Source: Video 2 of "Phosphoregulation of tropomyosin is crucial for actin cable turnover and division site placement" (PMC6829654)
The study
The authors ask whether phosphorylation of the fission yeast (S. pombe) tropomyosin Cdc8 at serine 125 regulates actin filaments, using yeast mutants and purified proteins. S125E is a mutant meant to mimic constant phosphorylation.

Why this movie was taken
It is a cell-free test with the actin-severing protein Adf1 (cofilin), imaged by TIRF microscopy in an open glass chamber with methylcellulose. Rabbit muscle actin filaments (Alexa Fluor 488) are magenta; Cdc8 carrying an Atto dye is cyan; overlap of the two looks pale to white. Left panel: filaments coated with wild-type Cdc8. Right panel: filaments coated with Cdc8-S125E. Adf1 is added to both at t = 0 s. The matching figure gives 125 nM actin, 400 nM wild-type or 1,200 nM S125E Cdc8, and 100 nM Adf1. The printed clock runs from 0 to 316 s over 80 frames, about 4 s per frame (the legend says 2 s). Scale bars 5 µm.

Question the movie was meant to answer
What happens to the filaments and their Cdc8 coat after Adf1 is added, and does it differ between wild-type and S125E Cdc8?

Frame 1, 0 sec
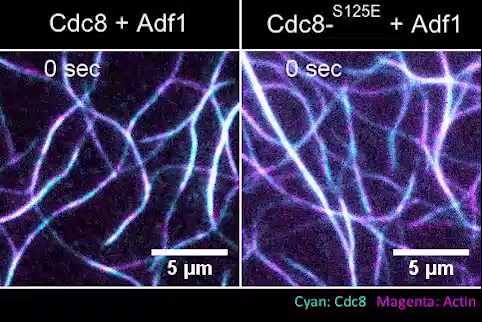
Both sets of actin filaments are still long, mostly continuous and carrying Cdc8, so this is the starting state before Adf1 has had visible effect. Cdc8 is a coiled-coil dimer; from other work, tropomyosin dimers join end to end into cables along both sides of the filament, each contact weak but the chain cooperative. Cofilins such as Adf1 bind between neighbouring actin subunits, alter the filament's twist, and sever mainly where cofilin-decorated and bare stretches meet. The two proteins compete for actin, so an intact Cdc8 coat should delay Adf1, while gaps could give it a foothold. The experiment asks whether a phosphate-like charge at serine 125 weakens that protection.

In both panels Cdc8 and actin signals overlap along most filaments, but unevenly: some stretches are Cdc8-rich, others show mainly actin, which suggests incomplete or uneven coats. The brightest, thickest strands, notably in the S125E network, are probably several filaments lying together, which may slow their loss. S125E coats its filaments here, but at three times the wild-type concentration, probably to offset weaker binding. Adf1 carries no label, so its action must be read from breaks, shortening, and loss of Cdc8 or actin signal.

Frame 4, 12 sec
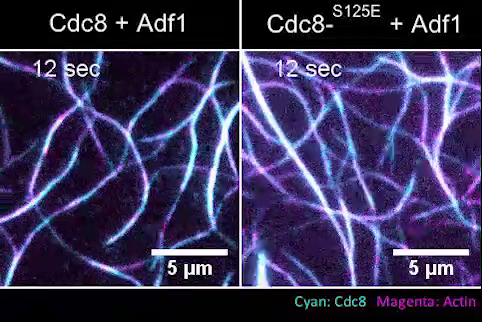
Adf1 has not visibly cut up either network in the first 12 s. Most filaments stay continuous and keep overlapping actin and Cdc8 signal, so both coats are holding for now. This lag is expected if Adf1 must first mix in, find exposed actin and build up short decorated stretches before it severs, though unlabelled Adf1 cannot be seen doing so.

What changes is mainly filament position and shape. Under wild-type Cdc8, a kinked filament relaxes into a smoother curve and a loose strand near the top swings sideways, as thermally bending, partly tethered filaments do. Among the S125E filaments, a thick strand carrying both actin and Cdc8 appears at the lower edge by 4 s and brightens. It is probably a bundle drifting into the thin TIRF layer, since new growth would hardly make one so thick so fast. A faint S125E filament arching nearby dims, but drifting out of that layer would look the same as disassembly.

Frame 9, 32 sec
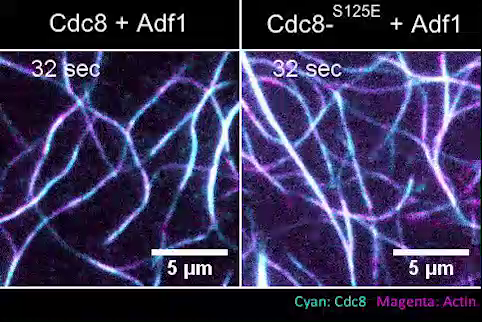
Adf1 has probably begun to sever, with first breaks in both networks, although most filaments and nearly all thick strands remain intact and carry Cdc8. Under wild-type Cdc8, a thin filament crossing the bright strand near the right edge is continuous at 16 s. By 20 s it is a stub and a separate lower piece that lies at a new, shallower angle, and the gap drops to background and stays there through 32 s. Two ends that part and reorient fit severing better than a segment lifting out of the TIRF layer. This filament had no obviously bare stretch, so uneven coating does not by itself explain the cut.

Among the S125E filaments, a long thin one running toward the central junction has a weak, actin-rich middle at 20-24 s, and a gap appears there by 28-32 s. A break at a coat-poor spot is what Adf1 access to exposed actin would produce, but the residual signal leaves it less certain.

The wild-type side strand that snaps from curved to straight between 28 and 32 s keeps its Cdc8, so a tether probably let go. Part of an S125E arch at upper left looks richer in actin, perhaps from local Cdc8 loss, but it fluctuates. A few breaks cannot yet rank the coats.

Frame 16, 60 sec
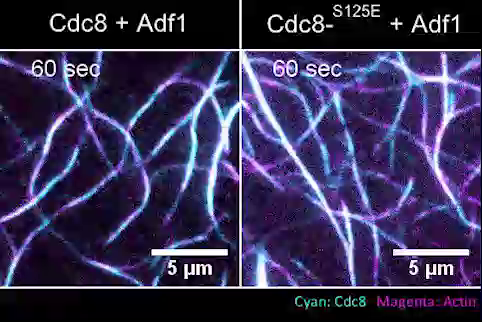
Adf1 severing is probably continuing in both networks, and it strikes where Cdc8 is sparse. Under wild-type Cdc8, a filament near the right side runs down to the bottom strand through a short actin-rich stretch with little Cdc8. That stretch fades from 40 s and is gone by about 48 s, leaving a tapered, actin-rich end and a gap that remains at 60 s. Loss exactly at the coat-poor spot fits Adf1 reaching exposed actin, although lifting from the TIRF layer would also dim it.

In the S125E network, the filament left of the central crossing that opened a gap is now clearly in two pieces. By 40 s the long left piece ends freely and the short right piece has swung in against the thick strand, so the two halves no longer lie on one line. Beside that strand, thinner filaments have faded or become patchy. Several losses look abrupt at 60 s, but compression partly smooths the preceding frames, so this need not be a burst of cutting.

The rest of the wild-type framework keeps its layout and Cdc8 signal. Thick strands probably survive because they contain several filaments, so one cut does not open a gap. That, and the S125E network's many thin filaments, make any apparent difference between coats only provisional.

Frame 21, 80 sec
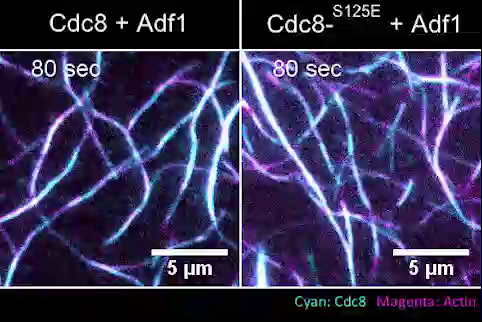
Adf1 severing is now clearest in the S125E network. The filament arching right from the central junction is still continuous at 72 s, though its actin-rich middle has been weakening since 60 s. At 76 s it gives way: the arm still held at the junction drops onto the filament below, and the far end is left as an isolated, Cdc8-rich fragment about 2 µm long. Two pieces moving independently fit a cut, and its position fits Adf1 binding where the coat is sparse, then severing near the edge of a Cdc8-covered stretch. At 80 s a second Cdc8-bearing filament, hanging from the upper right junction, also separates from its upper attachment, though a single frame cannot show whether it was cut. Left of centre, the long piece freed earlier has swung up and now curves across to the thick strand, as a released filament straightening out would. The thick S125E strands persist.

Wild-type filaments mostly keep their length and Cdc8, but they rearrange. At 80 s one curved filament lets go of its neighbour near the central crossing and straightens across to meet the end of the side strand, so the two now look like one long diagonal. A slipped contact explains this as well as a cut.

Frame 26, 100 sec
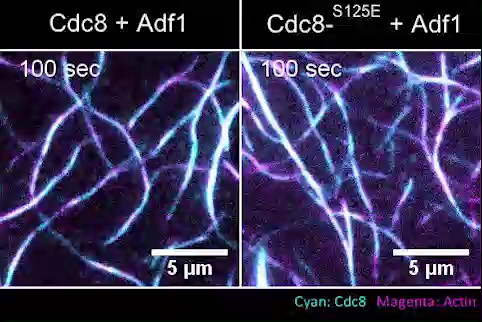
Adf1 probably cuts little in this interval, which is mostly one of filaments settling after earlier breaks. The isolated S125E fragment swings from curved to nearly straight, and an actin-rich tail comes into view, bringing it to roughly 3 µm. Its old connection to the central junction does not return, so the cut at 76 s stands. Subunit addition from so little actin could not lengthen the fragment in seconds, so the tail is probably an existing part of it settling into the TIRF layer. The S125E filament below the upper right junction, by contrast, nearly reconnects at 96 s before turning patchy, so its separation at 80 s was at least partly movement. A Cdc8-bearing link between the central apex and the top strand also appears. The thick S125E strands still hold their Cdc8.

Under wild-type Cdc8, the filament rising toward the upper left crossing does not lose its partner: between 80 and 84 s its tip slides down the neighbouring actin-rich filament and then stays hooked onto it, so a contact slipped without a visible cut. A faint, actin-rich arm along the bottom fades by about 96 s, through disassembly or lifting from the TIRF layer. Most wild-type filaments remain long and coated.

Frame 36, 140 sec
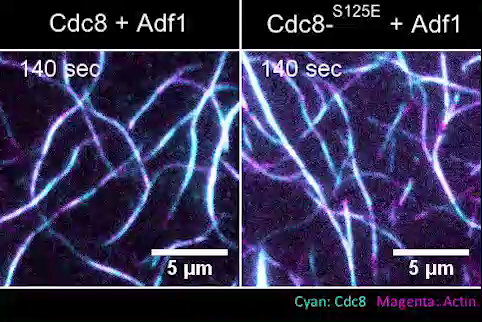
Adf1 has probably begun to displace Cdc8-S125E from one of the thick strands. Just below the upper right junction, a short stretch turns actin-rich by about 120 s and stays so through 140 s, when it also looks thinner. Actin signal persists where Cdc8 signal falls, and drift out of the TIRF layer should dim both, so local coat loss is the better reading. Adf1 occupying the exposed actin is a guess, and the strand has not clearly parted.

The isolated S125E fragment holds together through 132 s, then by 140 s it has a Cdc8-rich upper piece and a patchy, actin-rich lower one. That fits a cut in its thinly coated part, though movement could again mimic it. The filament below the upper right junction also turns actin-rich at its top end.

The wild-type network hardly changes: its main filaments keep their length, layout and Cdc8 over these 40 s. The contrast favours a less protective S125E coat, but most S125E filaments survive too.

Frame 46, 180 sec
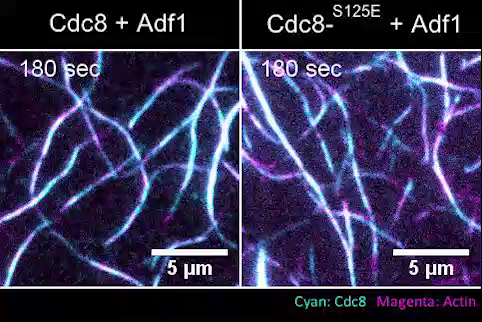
Adf1 probably acts most where each coat is already thin, but nothing in this interval is a certain new cut. Under wild-type Cdc8, the diagonal filament reached the lower left crossing at 140 s through an actin-rich stretch. That stretch weakens from about 156 s and by 180 s is close to background, while the rest stays long and Cdc8-rich. This could be severing where Cdc8 is sparse, or only that flexible end lifting from the TIRF layer. The other main wild-type filaments hold.

In the S125E network, the stretch joining the V-shaped pair near the apex to a Cdc8-rich rod below is actin-rich and thins steadily, to less than half its early signal by 180 s. Gradual thinning around a surviving Cdc8-rich rod fits Adf1 taking actin where the coat is poor. A side filament's lower end also separates from the right-hand thick strand by 180 s, through a cut or a released contact, and the thin actin-rich link toward the top strand fades. The actin-rich patch on the thick strand persists and the strand keeps narrowing there without clear parting, so local Cdc8-S125E loss need not lead quickly to a cut.

The isolated S125E fragment again has a continuous actin-rich tail, so the cut I suggested at 140 s was probably movement or signal fluctuation. Coat gaps now seem to matter for both proteins.

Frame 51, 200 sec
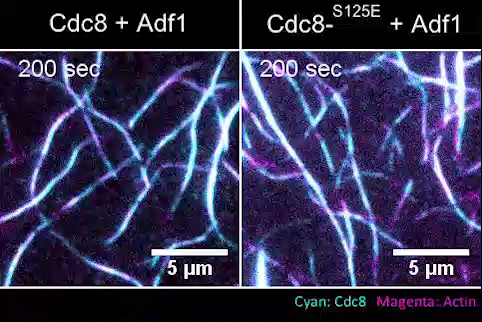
A wild-type filament has developed a sharp soft spot near the central crossing, which is probably Adf1's doing but is not yet a proven cut. The curved filament bends smoothly until about 192 s; by 200 s its lower arm has straightened and meets the upper part at a sharp kink, with only faint signal just above it, as if stored bending had been released. Cofilin-decorated actin is more compliant in bending (PMC7961102), so a short Adf1-bound stretch could bend like this, and so could a partial break. The long diagonal no longer runs straight through the crossing, but its two halves were separate filaments that came to overlap earlier, so their offset shows a shifted contact rather than severing. All these filaments keep much of their Cdc8.

In the S125E network, the right-hand strand beside its long-standing actin-rich patch has thinned to roughly a quarter of its early signal by 200 s, so most of its filaments there have probably gone and only a faint link remains. Local Cdc8-S125E loss preceded this thinning by over a minute. The Cdc8-rich rod below the V-shaped pair is now almost detached, across an actin-rich stretch that has nearly vanished. The thick strand carrying both actin and Cdc8 that arrives at 192 s and lengthens downward is probably a bundle settling into the TIRF layer, not new growth.

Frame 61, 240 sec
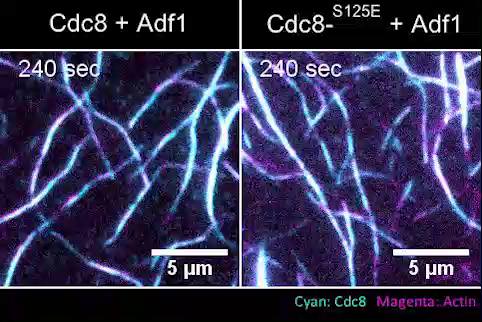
Adf1 has probably brought the right-hand S125E strand close to parting at the patch where Cdc8 was lost earliest. From 220 to 236 s the actin-rich patch swings sideways, away from the top of the lower strand, and only a trace of signal joins them. Pieces that move apart after local coat loss fit severing of most filaments in the strand; by 240 s the patch leans back toward the lower part, so a thin link may still hold. The Cdc8-rich S125E rod below the V-shaped pair also remains separated by a nearly empty gap.

Under wild-type Cdc8, the kinked filament shows a gap just above its kink from 200 s, down to background at 220-236 s, yet signal bridges it again at 240 s. That fits a flexible segment moving in and out of the TIRF layer better than a completed cut. The lower diagonal filament bends by about 220 s where it meets the neighbouring actin-rich filament, but a faint thread still runs from that joint to the central crossing, so it has not been cut there. Other wild-type filaments keep their length and Cdc8.

The faint S125E arch beside the right-hand strand, actin-rich at its free end, looks shorter at 240 s, by disassembly or by lifting from the layer. Overall, most Cdc8-rich stretches in both networks survive.

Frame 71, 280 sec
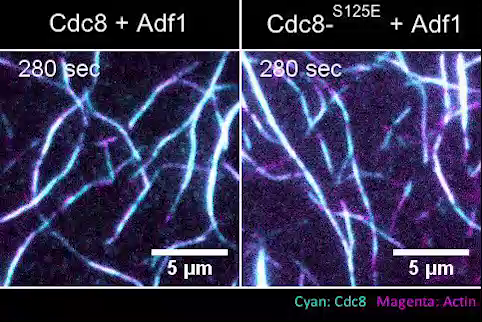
Adf1 has now given a very clear cut in a wild-type filament whose coat is thin. The filament running down from the upper left crossing has proportionally less Cdc8 than its neighbour, and least around its middle. It is whole at 240 s and gives way near there by about 248 s. By 252 s its upper part ends freely and its lower part has swung away, still held at its base. Independent movement of the two pieces fits severing better than lifting from the TIRF layer. The upper piece then holds its length until 268 s but is only a stub by 272 s, and that abrupt step suggests a second cut rather than steady loss from the end. At 272-276 s an actin-rich arm bends from the tip of the lower piece across to the neighbouring Cdc8-rich filament; it may be the newly cut segment caught there, or the lower piece's own flexible end. By 280 s the lower piece is upright with a short actin-rich tip.

Neighbouring Cdc8-rich filaments stay intact, supporting local coat protection, and the kinked filament remains bridged.

The S125E arch reaches its strand again at 260-276 s and then appears short at 280 s, so its length reports movement as much as loss. The thin link at the S125E patch, the thick strands and the isolated fragment persist. Sparse coating therefore leaves wild-type filaments vulnerable too.

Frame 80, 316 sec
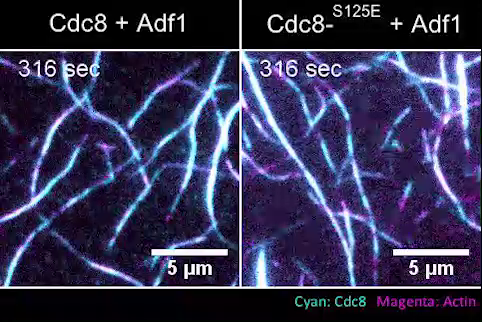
Adf1 has probably made a similarly clear cut in the S125E network. The filament hanging from the upper right junction is whole at 296 s, but by 304 s its upper part is parting from the lower piece, and by 308 s it has swung over to the right-hand strand. Both pieces stay separate through 316 s. Independent movement again favours severing. The upper part is Cdc8-rich, and the break lies lower down, where the filament's share of Cdc8 is lowest, as expected if Adf1 works beside a coated stretch. The isolated S125E fragment also loses much of its actin-rich tail, leaving about 2 µm with a Cdc8-rich tip, although that tail has fluctuated before.

Under wild-type Cdc8, the stub at the upper left crossing disappears, while the freed lower piece flexes and stays tethered. Wild-type filaments mostly finish long and Cdc8-coated. The S125E network keeps its thick strands and Cdc8-rich pieces but has lost more of its thin filaments.

When bound, both coats seem to shield actin, with coat-poor stretches vulnerable. The larger S125E loss would fit a less complete or less protective coat, but this movie cannot separate the two. In other work, S125E binds F-actin less tightly (PMC7411518), which probably explains the threefold higher concentration used here.

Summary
Cdc8 dimers, known from other work to join end to end along actin, compete with Adf1, which binds exposed subunits and severs near the edges of Adf1-bound stretches (PMC5404920). Both networks begin long and unevenly coated, and little changes in the first 12 s. A wild-type filament then breaks cleanly at 16-20 s, an S125E filament opens by about 30 s and is in two pieces by 40 s, and a wild-type filament loses a Cdc8-poor stretch by 48 s. At 76 s an arched S125E filament parts, one arm dropping and a Cdc8-rich fragment left alone. From about 100-140 s one thick S125E strand loses Cdc8 in a patch and thins there to roughly a quarter of its early signal by 200 s, leaving at most a faint link. An S125E rod nearby is gradually isolated by about 200 s. Clear late cuts follow in a thinly coated wild-type filament (244-252 s) and an S125E filament (304 s). Some other apparent losses reversed, so they were movement out of the TIRF layer. Most thick strands survive.

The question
The movie answers partly. After Adf1 addition, well-coated stretches mostly keep their actin and Cdc8 under both proteins, and most breaks fall where Cdc8 is sparse, though the first wild-type break had no obvious coat gap. Loss is greater with S125E: leaving out the edge region where a bundle drifts in, its traceable actin length falls by about 20% over the movie, against about 10% for wild type, which is flat after the first minute. That is not a clean comparison: S125E began with more faint filaments, was used at three times the concentration, and some losses reversed. In the paper's companion movie with another severing agent, swinholide A, bare actin is gone within 40 s, wild-type-coated filaments persist for minutes, and S125E-coated filaments fragment progressively. That supports weaker protection by S125E, but swinholide is not Adf1. Bound S125E clearly can protect; how far its defect is weaker binding, known from other work (PMC7411518), rather than weaker shielding is unresolved without bare-actin and no-Adf1 controls, replicates and severing counts.

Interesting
1. Cdc8-rich and actin-rich segments sit side by side on one filament. The isolated S125E fragment keeps a Cdc8-rich tip from 76 to 316 s, suggesting lasting coat domains, as cooperative binding would produce. Moderately sure; bleaching Cdc8 within a domain would show whether dimers exchange, and labelled Adf1 would show whether it fills the gaps.

2. Local Cdc8-S125E loss came before strand thinning: Cdc8 fell relative to actin in the patch from about 100 s, the strand narrowed over the next minute and more, and the patch swung sideways at 220-236 s. Yet a faint link seems to remain. Labelled Adf1 can displace Cdc8 from such patches in other work (PMC5404920), and a surviving filament of the bundle may hold the rest. Moderate confidence in the order, low in the cause; single filaments with labelled Adf1 at several concentrations would test it.

3. A wild-type filament kinked sharply at about 200 s, showed a gap above the kink until 236 s, then was bridged again while the kink lasted to the end. A flexible, Adf1-bound spot might bend without breaking, since cofilin-decorated actin is more compliant (PMC7961102), though a crossing filament could mimic this. Low confidence; measure bending fluctuations alongside labelled Adf1.

